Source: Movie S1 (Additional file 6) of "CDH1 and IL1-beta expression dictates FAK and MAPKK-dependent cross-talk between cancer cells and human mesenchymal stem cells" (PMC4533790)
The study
The authors grow human bone marrow-derived mesenchymal (stromal) stem cells (hMSCs) together with a range of human cancer cell lines in culture, and examine how each cell type affects the other's form and growth.

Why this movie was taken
It follows live one of these direct co-cultures, hMSCs with the breast cancer line MCF7. The hMSCs are a telomerase-immortalised line expressing GFP (green); MCF7 cells are red (the paper describes MCF7 stably expressing mCherry). The colours mark cell type, not a cell activity. No drug treatment is mentioned. Single panel, two-colour fluorescence, Nikon BioStation IM-Q. Images were taken every 30 min; the printed labels run from round 1 to 133, about 66 h in all. The file has 67 frames, so probably every second round is shown, about 1 h per frame (inferred). A small scale bar at bottom left appears to read 10 µm. There is no hMSC-only or MCF7-only control in the movie.

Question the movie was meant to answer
How do hMSCs and MCF7 cells behave over nearly three days when cultured together in the same dish?

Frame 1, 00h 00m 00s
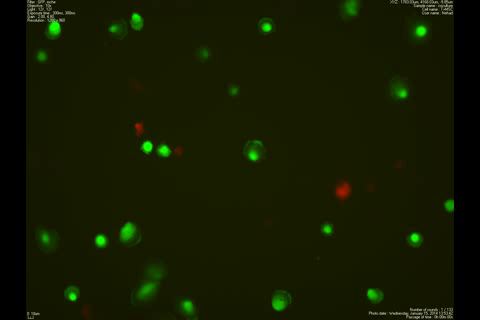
Two human cell types have been put in one dish with opposite habits. The hMSCs, marked by GFP, are mesenchymal: in culture they normally attach through integrins, stretch into long spindles on actin stress fibres, and migrate singly. MCF7 cells, marked by mCherry, are luminal breast cancer cells that keep E-cadherin junctions and usually grow as compact epithelial islands. Mixed together, they can affect each other by secreted factors, by contact, and by competing for or remodelling the surface. The movie asks how each type's shape, position and number develop over nearly three days; without single-culture controls, it cannot by itself assign a behaviour to the partner cell.

At the start the hMSCs look freshly plated. About two dozen are round and mostly solitary, with no spindle shapes or long processes, as expected when cells have been detached and have not yet rebuilt adhesions. Several are blurred or haloed, probably because they sit at different heights and are not yet flattened, so the rings need not be spreading edges. MCF7 cells are fewer and mostly dim, though weak mCherry or focus could hide some. They form no island yet; two lie close to a pair of hMSCs, while most cells have open substrate around them.

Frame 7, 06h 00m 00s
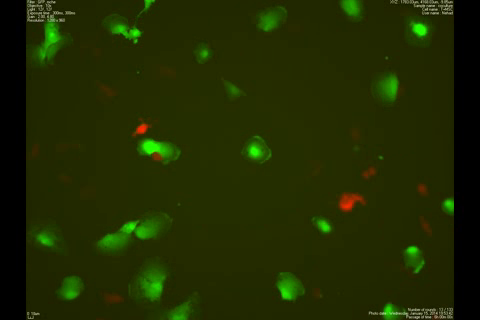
The hMSCs are rebuilding adhesions and spreading. Most have broadened into thin fans or discs around a thicker, brighter body, as expected when integrin contacts form and Rac/Arp2/3-driven actin pushes out lamellae. Some of the rims I attributed to focus were probably early lamellae: the central hMSC keeps its rim as it flattens. Polarity is only starting, with one cell tapered and a few one-sided, but no long spindles. Several hMSCs now touch, including the pair beside the MCF7 cells.

One hMSC near the top rounds up, becomes lobed around 4 h, then resolves into two bodies joined by a thin strand and moving apart. Division is possible, but fragmentation or retraction could look similar.

MCF7 cells are also attaching: the brightest goes from round to irregular with an arm, and a small one moves from beside the hMSC pair to beneath it. More faint MCF7 cells are visible, probably through settling or improved focus rather than growth. There is still no clear island.

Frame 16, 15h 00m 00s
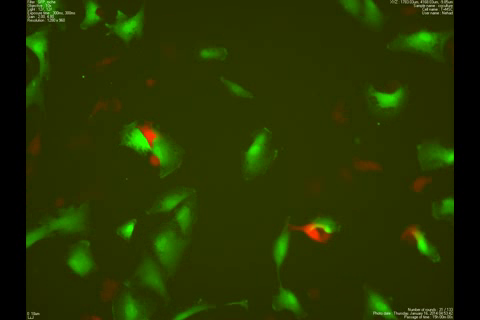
The hMSCs now become polarised, migratory cells: many discs have turned into spindles or tailed fans, consistent with Rac-driven protrusion at one end and RhoA/myosin contraction at the rear. They are also cycling. At 10 h one in the lower-left group appears as two bright, round daughters, which have flattened by 12 h. At 11 h a lower-centre spindle is likewise two touching spheres; by 12-13 h these are two elongated cells joined by a thin strand, so they are sisters. The lobed hMSC near the top spreads again by 12 h, arguing against lethal fragmentation; its pieces seem to come back together, so division there is less certain.

MCF7 cells increasingly sit against hMSCs. The bright right-hand cell rounds up, moves to a nearly stationary hMSC, touches it by 12 h, then spreads as the hMSC curves around it and sends an arm to one of the new lower-centre sisters. Another wedges between the left hMSC pair. Cadherin adhesion or chemoattraction could contribute, but chance encounters remain possible. Overlapping markers do not show fusion, and there is still no MCF7 island.

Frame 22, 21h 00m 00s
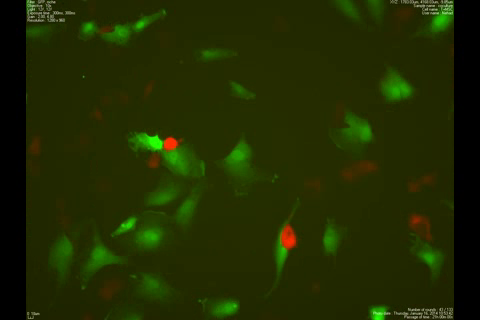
Contacts between the two cell types are proving dynamic, with cells pulling, releasing and changing partners. The bright right-hand MCF7 cell, whose arm already reached the spindle hMSC at 15 h, draws its body toward it and leaves the hMSC that had curved around it. A thin link remains at 20 h, and by 21 h the MCF7 cell lies compact against or over the spindle. Anchoring by the arm plus actomyosin contraction would explain this, though movement of both hMSCs may contribute. The clean separation argues against fusion with the first partner.

The MCF7 cell wedged between the left hMSC pair rounds up by 20–21 h while the brighter hMSC's edge becomes scalloped, suggesting retraction between remaining adhesions. Rounding could mean mitotic entry or loss of adhesion; no division is visible.

The upper-right hMSC becomes a bright sphere at 17 h and respreads from 18 h. A cleft by 21 h suggests daughters, so mitosis is likely. MCF7 cells still form no clear island.

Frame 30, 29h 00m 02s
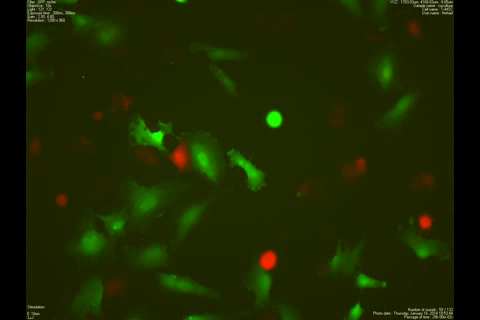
The hMSCs are proliferating as well as migrating, and this interval settles the earlier case: the cleft upper-right hMSC is two separate daughters by 25 h. A lower-right hMSC becomes a sphere at 25–26 h, then two respreading daughters by 28–29 h. The central hMSC is spread at 26 h, spherical at 28 h and dumbbell-shaped at 29 h, probably in cytokinesis. Its neighbour, which had migrated in, is now a sphere, probably entering mitosis. Cortical actomyosin tension and adhesion disassembly would drive the rounding; added thickness brightens the GFP.

The MCF7 cell on the spindle first stretches along it, as if using it as a track, then rounds up at its end by 28 h. The wedged MCF7 cell respreads undivided, so its rounding at 21 h was probably reduced adhesion, not mitosis. The far-right MCF7 cell looks round from 25 to 29 h, so mitotic arrest or weak adhesion is possible. No MCF7 division or island is clear.

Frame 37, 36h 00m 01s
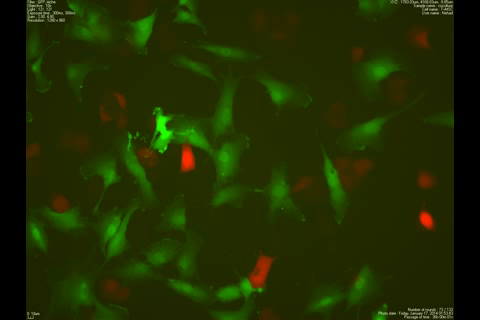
The hMSCs go through a burst of divisions that visibly raises their density. The central sphere and the dumbbell cell have both split by 30–31 h, confirming mitosis, and their daughters spread and taper within hours. More follow: a lower-left hMSC is a sphere at 30 h and two cells by 31–32 h; at 33 h two spheres and two touching pairs are present at once; and the hMSC under the lower MCF7 cell goes from sphere at 35 h to two bodies at 36 h. The clustering may reflect partial synchrony after plating. The bright left hMSC rounds at 35 h on thin retraction fibres, which probably preserve anchorage for respreading; by 36 h it is elongated, with division unresolved.

The bright MCF7 cells change more slowly. The lower one flattens into a single angular cell, so its rounding was not a completed division. The far-right one remains compact and undivided, making ordinary mitosis unlikely. The dim MCF7 cells, however, begin to build small islands. To the left, four wedge-shaped cells draw into a ring by 34–36 h; right of centre, a broad patch shows about three lobes. Cohesion of neighbours, division or both could produce these groups, as expected for cells that normally keep E-cadherin junctions.

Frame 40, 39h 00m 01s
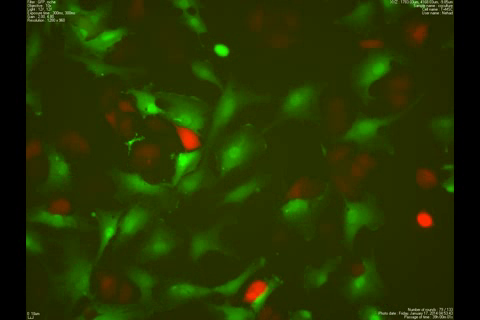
The hMSCs keep cycling and dispersing while MCF7 cells reshape mostly in place. The bright left hMSC is now resolved: by 37 h it is two separate bodies, which spread and polarise apart over 38–39 h, so its rounding was mitotic. A lower-right hMSC is a dumbbell at 37 h, probably in cytokinesis, and an upper spindle becomes a bright sphere between 38 and 39 h, probably entering mitosis.

Migration depends on rear release. The spindle beside the dim MCF7 patch moves its body downward by 37 h on a long thin tail, which is gone by 39 h, leaving a small GFP remnant. Myosin pulling probably outran adhesion disassembly and tore it. A branched remnant near the left MCF7 cells persists similarly.

The wedged MCF7 cell rounds against its hMSC at 37 h, then respreads undivided by 38–39 h between that hMSC and a new daughter, so this again looks like transient loss of adhesion. The dim MCF7 groups are growing: the patch right of centre goes from about three lobes to four or five, and another toward the upper right is now a clear two-lobed body. Probably these are small epithelial islands adding cells by division, though faint borders and spreading could exaggerate the gain.

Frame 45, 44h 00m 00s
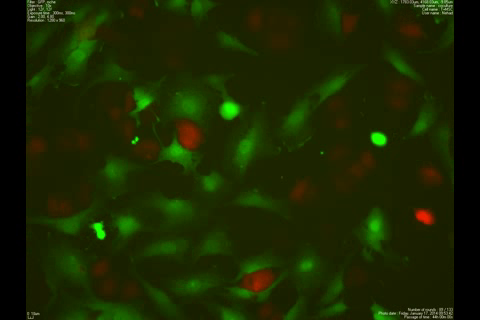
The hMSCs are still dividing, but one may now be dying. The upper-right hMSC is two bright spheres at 40 h; they respread by 41 h and become separate spindles, so cytokinesis to polarised migration takes only hours. A lower-right hMSC is a sphere at 41 h and adjoining bodies by 43 h. The central spindle and a right-hand hMSC are spheres at 44 h, probably entering mitosis. The upper sphere at 39 h yields no clear daughter pair, so my mitotic reading is uncertain. A lower-left hMSC shrinks with a ragged edge at 42 h and is a very bright lobed knot by 44 h: apoptotic blebbing is plausible, though an untidy division remains possible.

The lower MCF7 cell tapers, becomes a sphere at 40–41 h, then respreads from 42 h as one larger cell. Mitotic entry without cytokinesis is possible, but so is transient loss of adhesion. While round it coincides with GFP, then shows a GFP band across it, with hMSCs flanking both sides by 44 h; this suggests an hMSC lying over it, not fusion. The wedged MCF7 cell broadens, and the compact far-right one elongates without dividing.

The branched hMSC remnant collapses to a few beads, probably because its attachments fail.

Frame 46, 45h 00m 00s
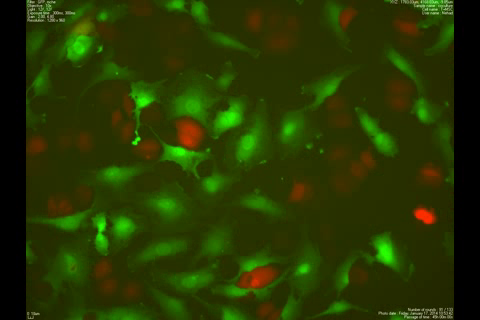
The hMSCs leave mitosis quickly. Within an hour the right-hand sphere becomes two elongated bodies end to end, most likely daughters still close to their division plane, respreading as cortical tension falls and adhesions rebuild. The central sphere also reattaches as a broad, notched cell, but two daughters are not yet distinct. The lower-left knot I suspected of dying is now two smoother, dimmer bodies joined at a waist, which favours an untidy division over apoptosis. The upper-left hMSC becomes more compact and may be rounding for mitosis. The overall brightening is probably exposure or focus, so I read only shape.

Interphase hMSCs keep migrating: the lower-right one advances and drags a tail, and the one near the dim MCF7 patch withdraws a fringed edge, leaving small GFP fragments. Another extends a process to the old beaded remnant.

The far-right MCF7 cell becomes notched; early cytokinesis is possible, but so is a shape change. The wedged cell holds its place.

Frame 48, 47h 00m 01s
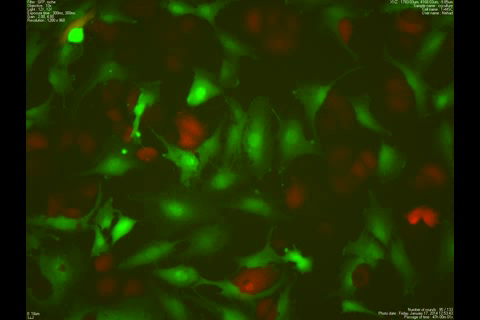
The hMSCs complete several divisions, and most daughters move from tethered to independently spreading within two hours. The notched central hMSC was dividing: it becomes two elongated cells by 46 h. The right-hand sisters part by 47 h, and the lower-left pair thins its link and spreads as two cells, so I drop apoptosis there. The lower-right hMSC I called migrating was probably dividing too, since a cleft sheet at 46 h resolves into extra cells. The upper-left hMSC goes from scalloped to a bright sphere, probably entering mitosis. Beside the lower MCF7 cell, a spindle contracts into a lobed knot; rounding or blebbing are both possible.

Capping the upper-left sphere, a curved cell carries GFP and mCherry together across its whole outline, unlike the other MCF7 cells. An hMSC stacked on an MCF7 cell, uptake and fusion all remain possible.

The hMSC above the wedged MCF7 cell contracts and pulls away by 47 h, yet the MCF7 cell stays put, now with a waist between two lobes. The far-right MCF7 cell's notch deepens into two lobes still joined by a bridge. This makes cytokinesis more likely, but separate daughters are not yet visible.

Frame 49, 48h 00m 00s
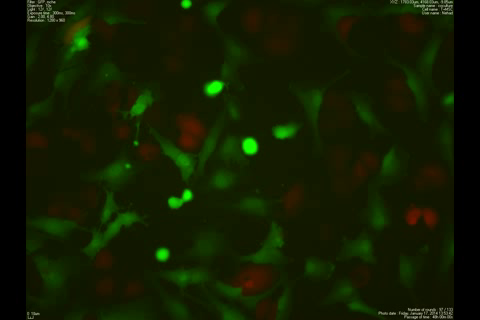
The hMSCs enter a second, partly synchronised wave of mitosis. Within one hour the broad central hMSC becomes a sphere, its right-hand neighbour and the cell above the central MCF7 cells contract to compact ovals, and others at the top edge and lower left round up. All probably use cortical actomyosin tension and adhesion disassembly. A flat hMSC at centre-left goes straight to two bright bodies joined at a waist, so rounding and much of cytokinesis can fit inside one frame interval. The central cells last divided around 30 h, so the fastest lineages could cycle in about 18 h, though I cannot prove lineage; cultured hMSC-TERT cells on average double in about 35 h (growth rate 0.020 per hour, PMC4781990).

The upper-left sphere is already irregular and respreading, daughters unresolved. The knot beside the lower MCF7 cell is replaced by spread hMSC bodies, which argues against blebbing death. The hMSC near the beads compacts, leaving a thin tether to a bead.

MCF7 cells largely hold position. The far-right one's lobes part further, with little visible bridge, so cytokinesis is now likely: the first probable division among the bright MCF7 cells.

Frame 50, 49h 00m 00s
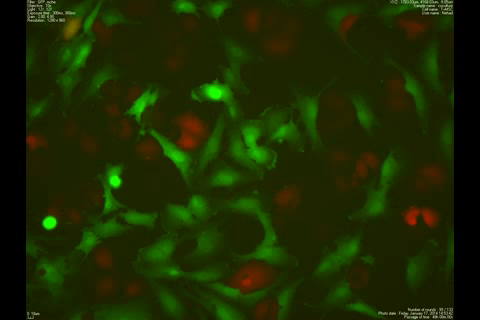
The hMSCs now exit mitosis almost together, many going from sphere to spread cell within one hour as cortical tension falls and adhesions rebuild. The central sphere has become two cells still touching at a narrow waist, with ruffled outer margins, so its division is confirmed. The centre-left pair flattens into two adjoining daughters. The right-hand neighbour of the central cell and the lower-left sphere have also respread, but I cannot see a clear daughter pair from either, so mitosis there stays likely rather than shown. The cell above the central MCF7 cells still has a bright thick body, now over a broad lamella. Two other left-hand hMSCs become spheres, probably entering mitosis, so the wave is only loosely synchronised.

The hMSC near the beads shortens its tether and the bead shifts toward it, suggesting the tether pulled it loose.

MCF7 cells barely change. The far-right cell's two lobes stay side by side without spreading, so completed division remains unproven.

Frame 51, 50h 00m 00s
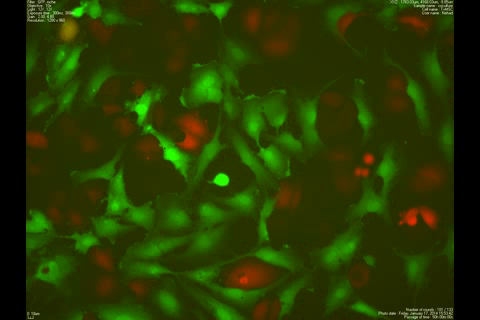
The hMSCs keep cycling quickly. The flat oval hMSC below the central MCF7 cells becomes a bright sphere with a short tether, probably entering mitosis as its adhesions disassemble. Both left-hand spheres are gone, replaced by spread cells at or near their positions; rapid respreading fits mitotic exit, but I cannot assign daughters. The central sisters pull apart and polarise, leaving a thin strand that could be a late midbody bridge or a retraction fibre. The centre-left sisters also separate. The thick hMSC above the central MCF7 cells flattens into a broad lamella without two clear daughters.

In the island right of centre, two MCF7 cells change from irregular lobes to one bright sphere and a close pair of smaller bodies. That is the arrangement expected of a cell rounded for mitosis beside two new sisters, so division is the likelier reading; apoptotic condensation would also give small, bright bodies. The far-right pair stays together, but its left lobe grows a knobby edge: respreading or blebbing. The lower MCF7 cell stretches into a lens between flanking hMSCs, perhaps shaped by their packing.

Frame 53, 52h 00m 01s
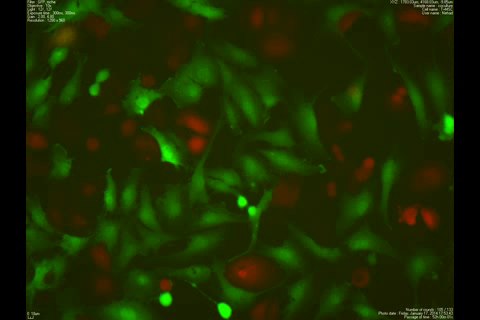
The hMSCs keep cycling fast enough to go from flat cell to two bodies within an hour. The sphere below the central MCF7 cells is a ragged two-lobed cell at 51 h and two flattened, adjoining daughters at 52 h, confirming mitosis. Two hMSCs still flat at 51 h, one beside those daughters and one at upper left, are now paired bright bodies, probably in or just past cytokinesis. Two lower hMSCs round up, probably entering mitosis, one keeping a long retraction fibre.

The dim MCF7 islands on the right-hand side are probably dividing in several places at once. The small bright bodies right of centre broaden into joined lobes, as respreading daughters would. At 51 h a bright close pair appears in the faint group above them; at 52 h several small compact bodies lie in that faint material, and one of the two upper-right lobes is replaced by smaller, brighter bodies. Repeated pairs make mitosis the likeliest cause, though contraction or death could explain single bodies.

The C-shaped central MCF7 material resolves into two bodies, by division or separation of neighbours. The far-right lobes now have a clear gap, strengthening the case for a completed MCF7 division.

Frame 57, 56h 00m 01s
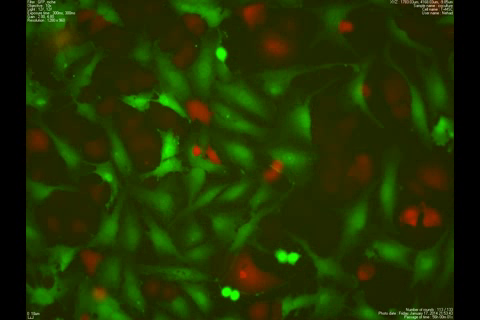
MCF7 cells now show their clearest division so far. The two central MCF7 cells both round into compact spheres at 54 h, as expected when adhesions are dismantled and the cortex stiffens for mitosis. By 55 h the lower one is two small bodies, which separate and begin to elongate by 56 h, so cytokinesis is very likely. The upper one respreads without visible daughters, leaving its rounding ambiguous. Because both rounded so soon after separating, the two bodies at 52 h were probably neighbours, not new sisters.

The hMSCs cycle alongside them: the bright cell next to this pair is a sphere at 54 h and two adjoining daughters by 56 h, while the upper-left one goes from sphere at 55 h to two linked, spreading cells. Two new hMSC doublets near the large lower MCF7 cell are probably in late cytokinesis.

The compact MCF7 lobes right of centre broaden again, further weakening apoptosis. In the upper-right group one cell becomes a sphere at 54 h and flattens again, probably in mitosis. A nearby dim, spread MCF7 cell contracts into two lobes against an hMSC, possibly dividing. Many dim MCF7 cells now lie together in multi-lobed islands that hMSCs line rather than enter, while the brighter ones stay scattered.

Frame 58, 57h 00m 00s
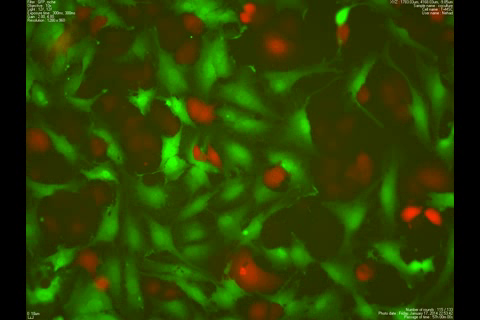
The hMSCs pass through mitotic exit and entry side by side. Both doublets near the large lower MCF7 cell lose their spherical form as adhesions rebuild; the upper one is now two flattened neighbouring cells, confirming division, while the lower one's daughters are hard to separate. The lower-right hMSC goes from flat to two bright bodies joined at a waist, probably in cytokinesis. The hMSC beside the upper-right MCF7 cell contracts to a bright teardrop, while that MCF7 cell elongates below it. Shared adhesion could stretch it, but so could its own contraction.

MCF7 cells are also reshaping. The far-right pair contracts from broad fans into compact ovals that part, showing two separate cells; lower adhesion or higher contractility would explain this. One central daughter broadens, fitting respreading after division. At the top, a flat MCF7 cell becomes two compact lobes, possibly dividing. The two-lobed cell I thought might be dividing against its hMSC is now one rounded body, which weakens that reading.

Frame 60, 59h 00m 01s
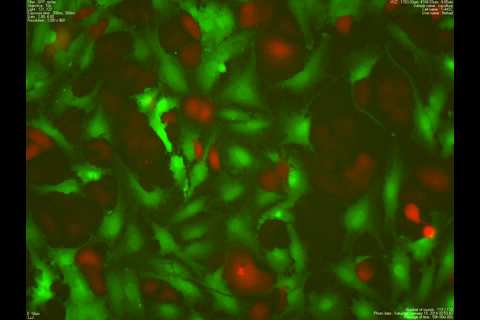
The hMSCs keep dividing and crawling into space between MCF7 cells. The lower-right doublet becomes two separate spindles, confirming its division. An hMSC at the upper-right edge goes from flat to a bright oval at 58 h and has respread by 59 h, probably through mitosis, though its neighbour hides any daughters. Left of centre, an hMSC lengthens beside a dim MCF7 cell, which contracts from a broad sheet to a small compact body. Pulling or crowding by the hMSC could contribute. The hMSC below narrows, its toothed edge suggesting retraction between remaining adhesions.

The two central MCF7 daughters become smooth, separate lenses with a thin hMSC process between them, so their division looks complete. The MCF7 cell right of centre goes from round to two unequal lobes; division or an uncovered neighbour is possible. The far-right pair rounds, then one extends a point to its sister, which now sits against an hMSC; contact seems to be re-forming. The top MCF7 cell's two lobes merge into one broad patch, weakening the division I suggested.

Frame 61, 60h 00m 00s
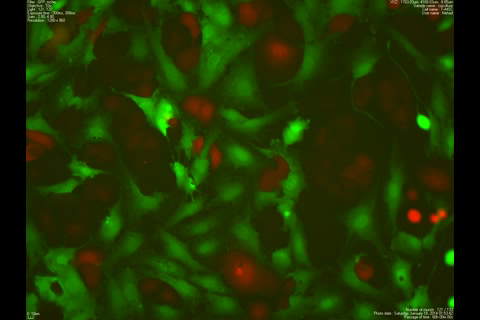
The hMSCs are letting go of old contacts while others enter mitosis. The long hMSC left of centre pulls its lower end up into a compact triangle and sends a process away from its neighbour, which shrinks to a spiky body; thin strands remain between them, consistent with myosin-driven retraction from persistent adhesions. The square hMSC right of centre becomes bright, compact and ragged, leaving GFP fragments; untidy mitotic rounding, retraction or blebbing are all possible. Two flatter hMSCs at the right become smooth, bright ovals, more typical of mitotic entry.

The far-right MCF7 pair fares differently. One cell becomes a sphere; its sister becomes two small joined bodies, partly overlapping GFP, and a dim third body appears nearby. After hours of shrinkage, apoptotic fragmentation is plausible, though another division is possible; the overlap does not prove engulfment. This weakens my contact-re-forming idea. The central MCF7 daughters turn angular, probably re-spreading, with the hMSC process still between them.

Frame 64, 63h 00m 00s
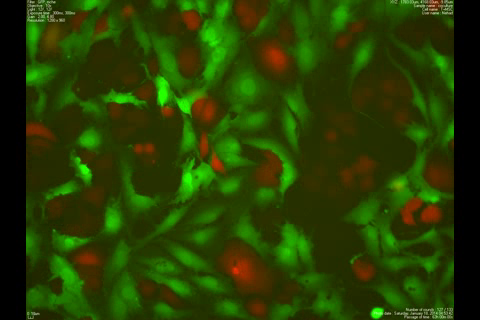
The hMSCs keep dividing, and the ragged square cell right of centre is resolved: it is two adjoining spindles by 61–62 h, so it was an untidy mitosis. Beside the central MCF7 daughters, an hMSC contracts into a bright two-lobed body at 62 h, probably in cytokinesis, and has spread again by 63 h. Its right-hand neighbour rounds at 61 h and gives two adjoining cells. As the first hMSC rounds, its process leaves the gap between the MCF7 daughters; these narrow and come to lie nearly end to end, perhaps because that barrier has gone.

The bright hMSC mass left of centre separates into three bodies, by division or by overlapping cells parting.

The far-right MCF7 pair rebroadens from 61 h, so I withdraw apoptotic fragmentation; transient rounding fits better, with division possible. The GFP–mCherry overlap nearby at 63 h could be hMSC over MCF7 material, or uptake. Two small, bright MCF7 bodies appear together in a dim left-hand MCF7 patch, possibly new daughters.

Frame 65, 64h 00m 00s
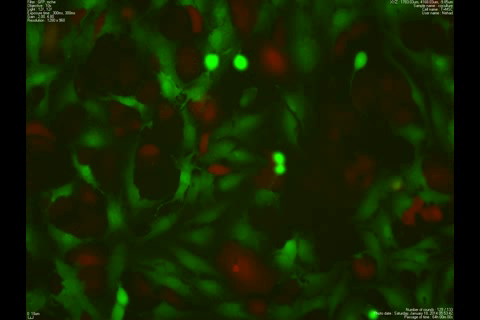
The hMSCs send several cells into division at once. The hMSC that curved around the MCF7 patch right of centre goes from a long crescent to two bright, round bodies joined at a waist, so rounding and most of cytokinesis again fit within an hour, and the MCF7 patch is left without its hMSC border. Above, two separate spheres appear where a flat hMSC and an elongated bright group lay; two cells rounding for mitosis is likeliest, though sisters are possible. An upper-right spindle contracts to a teardrop on a thin retraction fibre. The general dimming is probably exposure or display scaling, so I rely on shape.

The ragged hMSC left of centre narrows and trails strands, fitting retraction from persistent adhesions.

In the left-hand patch, the paired MCF7 bodies become one domed body, weakening my new-daughters reading. The lower central MCF7 daughter turns sideways away from its sister, so their end-to-end alignment was transient. The far-right pair now touches. The small GFP–mCherry overlap persists, its cause unresolved.

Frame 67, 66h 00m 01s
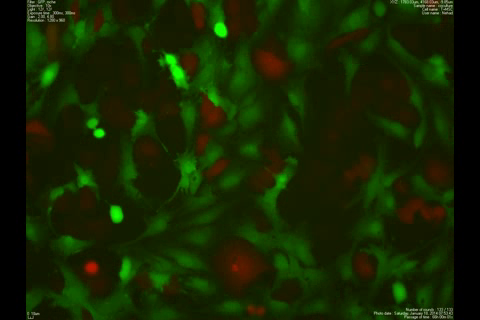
The hMSCs are still cycling as the movie ends. The two separate spheres near the top flatten into broad cells by 65 h, a rapid mitotic exit or re-adhesion with daughters unresolved. A flat left-hand hMSC becomes two small spheres between 65 and 66 h, probably in late cytokinesis, and the one below rounds up on a thin tether. The doublet right of centre gives one bright oval by 65 h, then an elongated body along the MCF7 patch, so I am less sure it divided. Left of centre, an hMSC process reaches the ragged cell at 65 h, then thins as its body contracts.

MCF7 cells may be dividing too: a bright lower-left cell that sat domed against a dimmer neighbour becomes a sphere, and a bottom-edge cell goes from round to two-lobed. The far-right pair forms a touching row of about four lobes, so both may have divided. The small GFP–mCherry overlap nearby resolves into an mCherry body without obvious GFP, favouring an overlying hMSC over uptake.

After 66 h, hMSCs have increased roughly fourfold and line the edges of compact, multi-lobed MCF7 islands that they do not enter. Without single cultures, mutual influence remains unproven.

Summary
Two cell types with different habits share one surface and sort into different arrangements. The hMSCs rebuild adhesions, polarise, migrate singly and divide repeatedly; MCF7 cells mostly hold position, and many dim ones grow into compact islands. At 0 h about 25 hMSCs are round and MCF7 cells few and mostly dim. By 6 h most hMSCs have spread, probably by actin-driven lamellae on new adhesions, and by 15 h many are spindles or tailed fans. From 10 h they divide: cells round, brighten as they thicken, split and respread, often within one to two hours. Their number rises roughly fourfold by 66 h, an average doubling of 30–35 h, close to the 35 h implied by the published growth rate of hMSC-TERT cells (PMC4781990). MCF7 cells touch hMSCs, stretch along them and release them (12–28 h). Dim MCF7 groups gain lobes from about 34 h, with probable divisions in several right-hand groups at 50–55 h. Among bright MCF7 cells, the far-right one probably divides at 45–52 h and a central one at 54–56 h. By 57–66 h hMSCs form a network lining multi-lobed MCF7 islands. I confirmed no death, fusion or engulfment.

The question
The movie answers this largely in the affirmative for both types: they survive and multiply side by side, and they stay mostly segregated. hMSCs spread and polarise (0, 6, 15 h), multiply (compare 0, 36 and 66 h) and still enter mitosis at the end. MCF7 cells keep an epithelial habit: the upper-right group goes from one or two lobes at 36 h to five or more by 60–66 h, while hMSCs run along its edge. Weak mCherry hides cell borders, so lobe counts are approximate and may miss or merge cells. Without single cultures, the movie cannot show whether either type changes the other's growth, shape or movement, or whether contact, secreted factors or crowding is responsible. Elsewhere hMSCs increased MCF-7 proliferation, more strongly in direct co-culture than across a membrane (PMC2998478); this movie neither confirms nor excludes that.

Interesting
First, hMSCs line the MCF7 islands instead of entering them, notably at the left and right of centre at 57–66 h. Differential adhesion, contact repulsion or simple space-filling could sort the types. The pattern is clear, its cause unknown. Membrane and E-cadherin staining, tracking against randomised positions, and cadherin or Eph/ephrin blocking would test it.

Second, one upper-left cell carries GFP and mCherry together from about 45 h to 66 h, with its GFP weakening relative to mCherry, whereas other bright MCF7 cells show almost no GFP. Stacking of an hMSC on an MCF7 cell, uptake or fusion could explain it. MSC–breast epithelial hybrids form in about 0.2–1% of co-cultured cells in other lines (PMC6412741), so fusion is possible but unproven. Confocal sections and nuclear labels would decide.

Third, the large lower MCF7 cell rounds at 40–41 h, respreads as one outline, then broadens about threefold between 36 and 66 h. Mitosis without cytokinesis would make a large polyploid cell; senescence, simple flattening or unresolved neighbours are alternatives, and confidence is low for any one. Nuclear and membrane labels, DNA content and senescence staining would separate them.

hMSC mitoses peak near 33 and 48 h, but they continue throughout and rise with cell number, so synchrony after plating is only a weak suggestion.

